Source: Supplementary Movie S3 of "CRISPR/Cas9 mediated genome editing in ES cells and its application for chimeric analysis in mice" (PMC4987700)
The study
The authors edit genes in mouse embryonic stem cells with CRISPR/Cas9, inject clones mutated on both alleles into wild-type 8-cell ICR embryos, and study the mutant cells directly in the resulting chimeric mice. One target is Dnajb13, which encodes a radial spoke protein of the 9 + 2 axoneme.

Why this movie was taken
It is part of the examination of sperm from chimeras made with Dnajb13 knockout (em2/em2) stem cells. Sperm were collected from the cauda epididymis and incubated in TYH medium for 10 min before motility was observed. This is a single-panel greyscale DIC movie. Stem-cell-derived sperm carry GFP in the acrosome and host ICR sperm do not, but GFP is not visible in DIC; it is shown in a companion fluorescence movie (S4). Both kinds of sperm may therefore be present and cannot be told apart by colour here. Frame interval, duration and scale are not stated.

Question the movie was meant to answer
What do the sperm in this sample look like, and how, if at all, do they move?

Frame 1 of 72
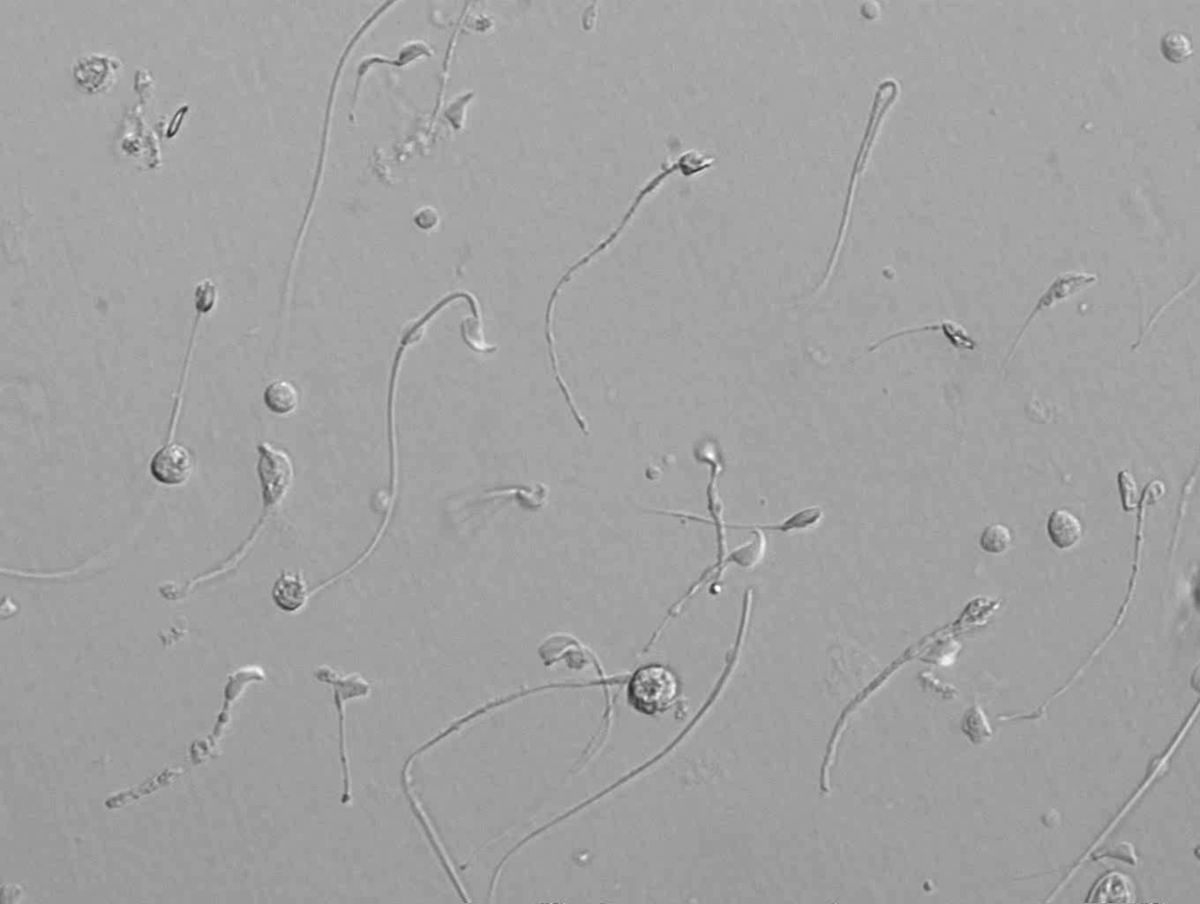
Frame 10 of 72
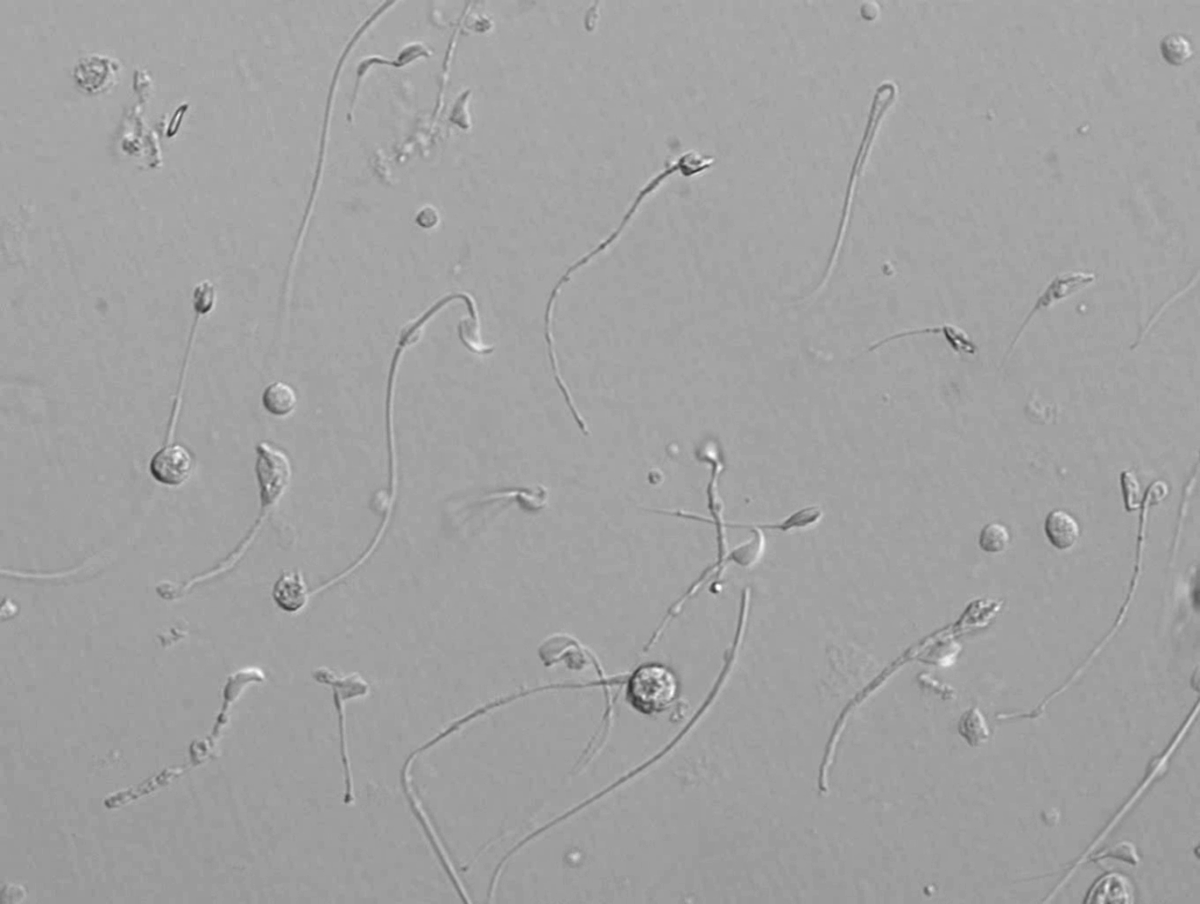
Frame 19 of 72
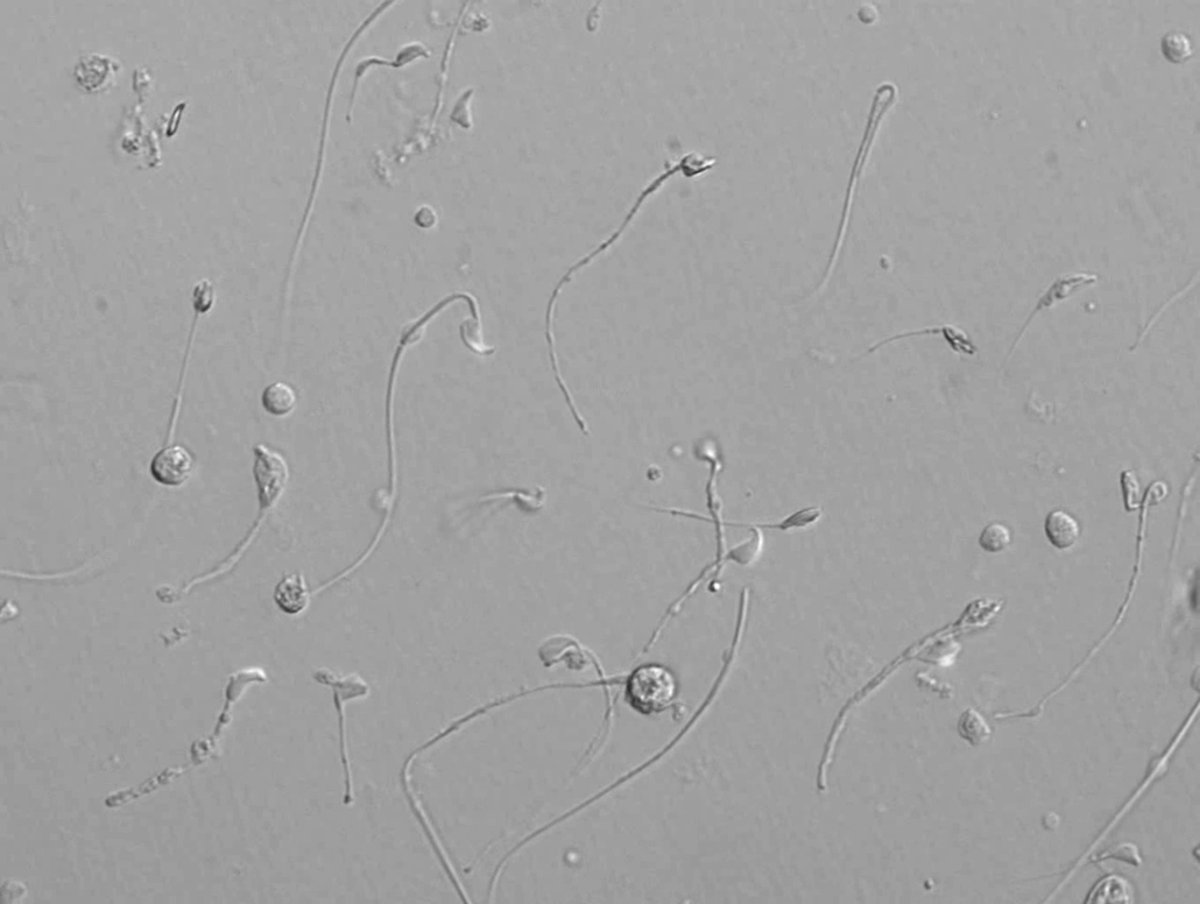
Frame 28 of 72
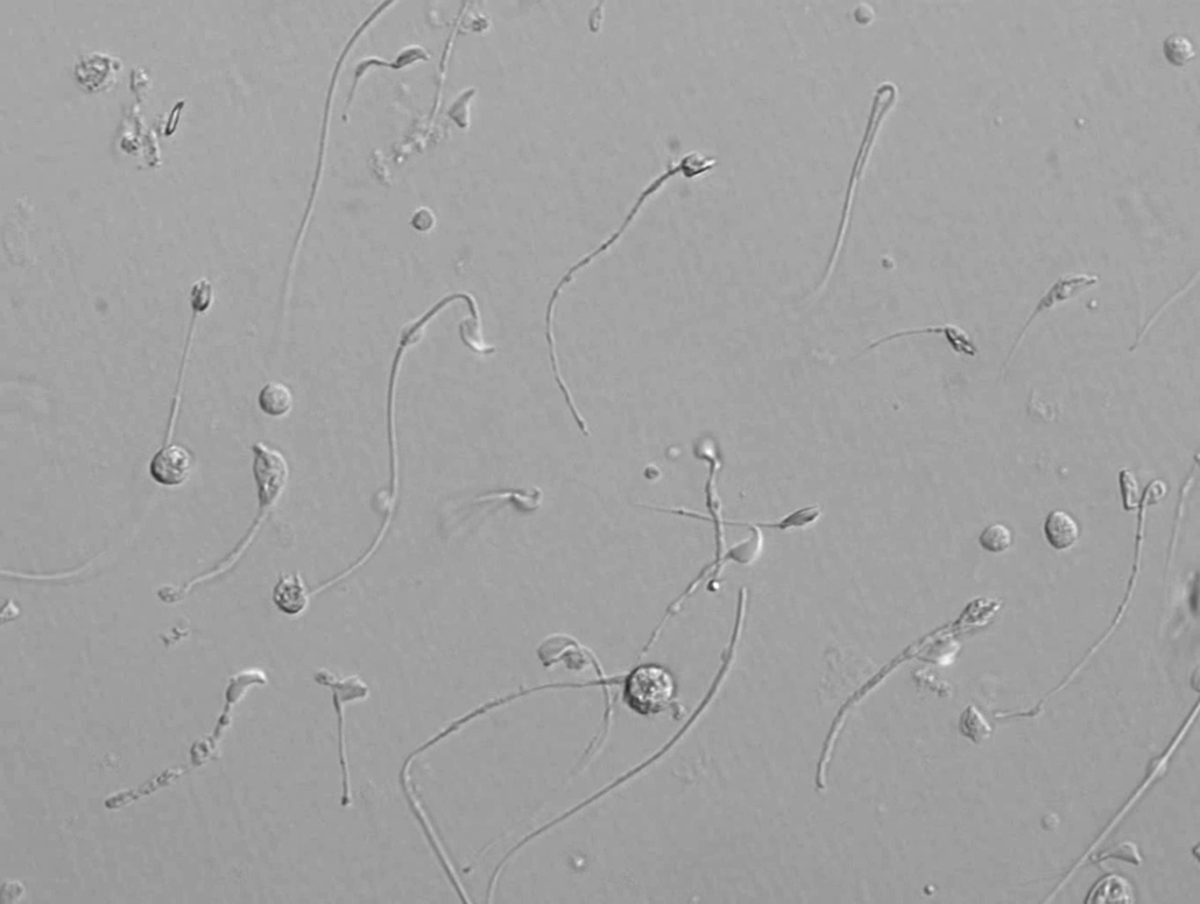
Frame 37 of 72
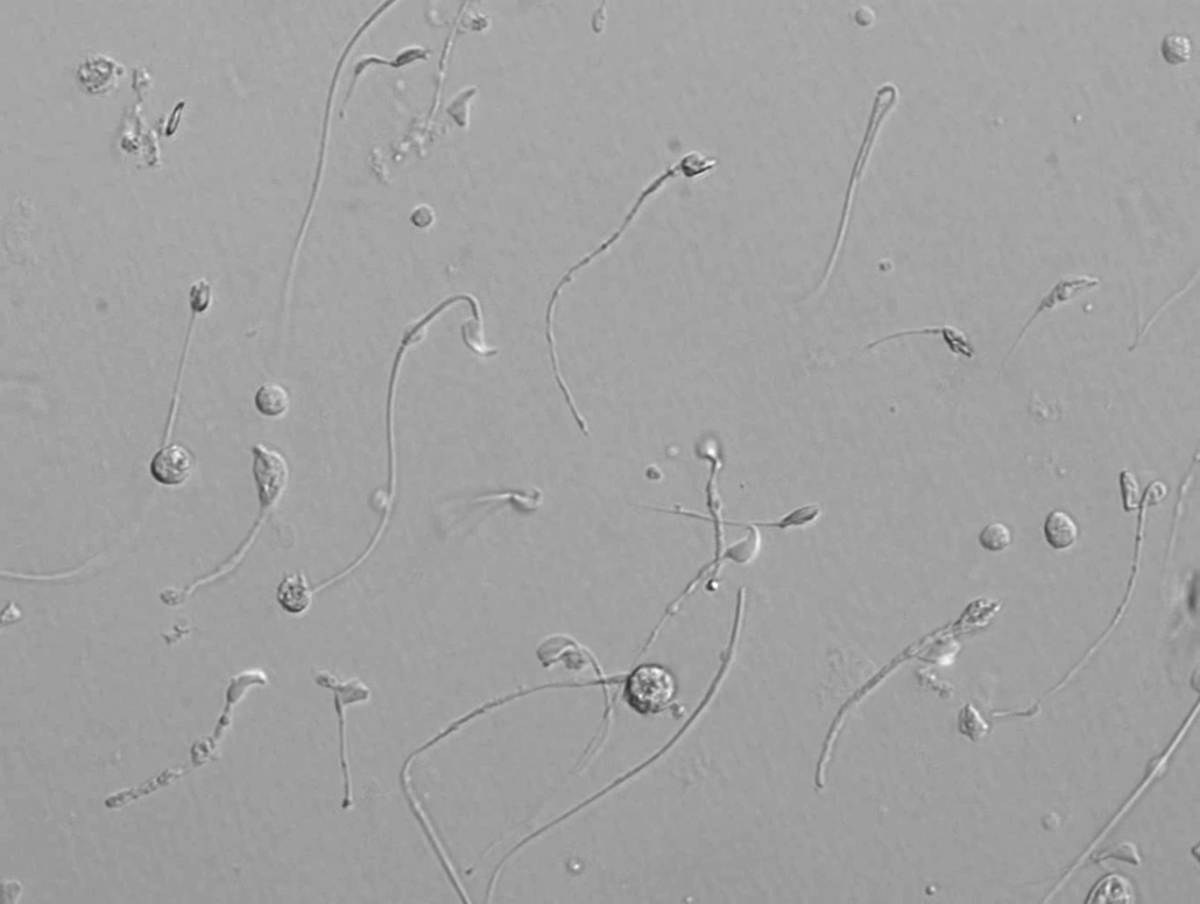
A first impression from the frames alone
The one tail that looks like a fan: splayed fibres, several axonemes, or a fast small beat hidden in each exposure. Seen: several faint strands spread behind one small head from a brighter, sharper upper strand. They keep their order while the cell drifts, and the fan slowly narrows without visibly reversing. Established: outer dense fibres and doublets can splay when a flagellum is badly assembled; a tail beating faster than the exposure leaves an envelope, and frame averaging can break an envelope into separate ghosts. Inference: splaying is favoured by the stable order and the one-way narrowing. A tail with several axonemes would look the same, and a stereotyped fast twitch is not excluded. If it does beat, this is the only motor activity in the field, and slow narrowing could mean falling amplitude as ATP runs out. Its genotype is unknown.

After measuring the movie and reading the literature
A short sperm tail frayed into several strands
In one sperm cell out of about 17 in the field, the short tail looks physically frayed into three or four strands that slowly close together, and it changes no more from frame to frame than tails that are standing still.

In one cell of about 17 with a head and tail in this field, a short tail opens like a fan. The fan is present in all 72 frames, drifts with its head, and appears without comment in Fig. 4d.

Three things cannot be tested here: what the strands are made of, the cell's genotype, and its motion within a single exposure.

Is it a hidden beat? Very probably not. After removing drift, the fan changes from frame to frame exactly as much as still tails do: correlation 0.957 against 0.925-0.971 in seven still-tail regions of similar contrast. The upper strand and the ray under it hold their angle while the lowest ray closes by roughly 5 to 11 degrees. A simulated swinging tail gives either two weak edge rays or frames that do not resemble each other. A twitch between four fixed positions would have to repeat within about 0.25-0.5 degree in every frame; one locked exactly to the camera cannot be told apart. The published still shows curved strands that seem to branch, judged by eye.

The best reading is a frayed flagellum: bundles of doublets or dense fibres separated along a short tail. Several axonemes on one head would look much the same, and adhering material is possible in such a debris-rich sample. The slow narrowing needs no motor. Strands may drift together, or the cell may roll: its head image changes late in the movie, and over the whole movie the fan's pattern loses its resemblance to the start. Fading amplitude as ATP runs out has no support.

In the fluorescence movie the cell shows only a faint spot, 7.6 counts above background, against about 240 for the bright stem-cell-derived heads. It may be a host sperm, or a mutant without a labelled acrosome. With one GFP-negative cell and no GFP-positive fan, no link to Dnajb13 can be drawn. The other DIC movie offers no clear second example, and the one other double-looking tail in this field is where two tails meet.

The paper reports immotile sperm with tail defects and does not discuss fraying in what I read. Frayed filaments in cauda sperm, identified as microtubules, are described for Ccdc183 knockout mice, and splaying of sperm tails into fibrils has been known since 1888. The first reader's observation and preferred reading hold, but this is a single, ordinary example of a known kind of tail breakdown.

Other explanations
1) Several axonemes or tails on one head, about 13%: for, stable strands from one neck; against, apparent branching and unequal thickness, neither decisive. 2) Fast beat hidden in each exposure, about 4%: for, frame interval and exposure are unknown, and a twitch repeating exactly in step with the camera cannot be told apart (zero-jitter simulation gives correlation 0.986); against, the 0.25-0.5 deg repeatability it needs and the two simulations. 3) Mucus, membrane or debris on a short tail, about 8%: for, faint strands and a sample full of debris; against, ordered convergence on the neck. 4) For the narrowing alone, projection change from roll of the cell, about 40%: the late head image changes, but the upper two rays stay fixed. 5) Codec artefact, under 1%: early background blocks are frozen, but the fan follows the head and is in the published still.

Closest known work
Nearest: PMC10629680 (opened; Ccdc183 knockout mice): many frayed filaments among cauda epididymal sperm by light microscopy, identified as microtubules by staining. Same: frayed tail filaments in cauda sperm from mice with a flagellar defect. Differs: another gene, many cells, not followed in time. Left as new: only one unassigned cell in a Dnajb13 chimera, with a slow narrowing of its fan. PMC4759005 (opened): review; rooster sperm flagella splayed into about 11 fibrils by light microscopy since 1888. PMC9126596 (opened; Tulp2 knockout): disrupted midpieces, worse along the epididymis; no splaying in the passages read. PMC2894780 (opened; Odf2 gene-trap chimeras): missing fibres and doublets, bent tails; no splaying in the passages read. PMC11094962, PMC7444823 (opened): nothing on splaying in the passages read. Dnajb13 searches showed no report of splayed Dnajb13 sperm, but none of those papers was opened.

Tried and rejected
Frozen codec blocks. Pivoting beat averaged over 0.05-20 cycles per exposure. Four-position twitch with jitter: excluded above about 0.5 deg, not excluded when locked to the camera. Rigid rotation of the whole fan. A second split tail near x 600, y 740: two tails meet there, so not counted; a faint side strand near x 490, y 850 does not join the neighbouring tail visibly. Frame interval from drifting spheres varied about 15-fold between objects, so not used. My first still-tail control (0.989) had higher contrast than the fan and was replaced by matched ones. First crop missed the cell.

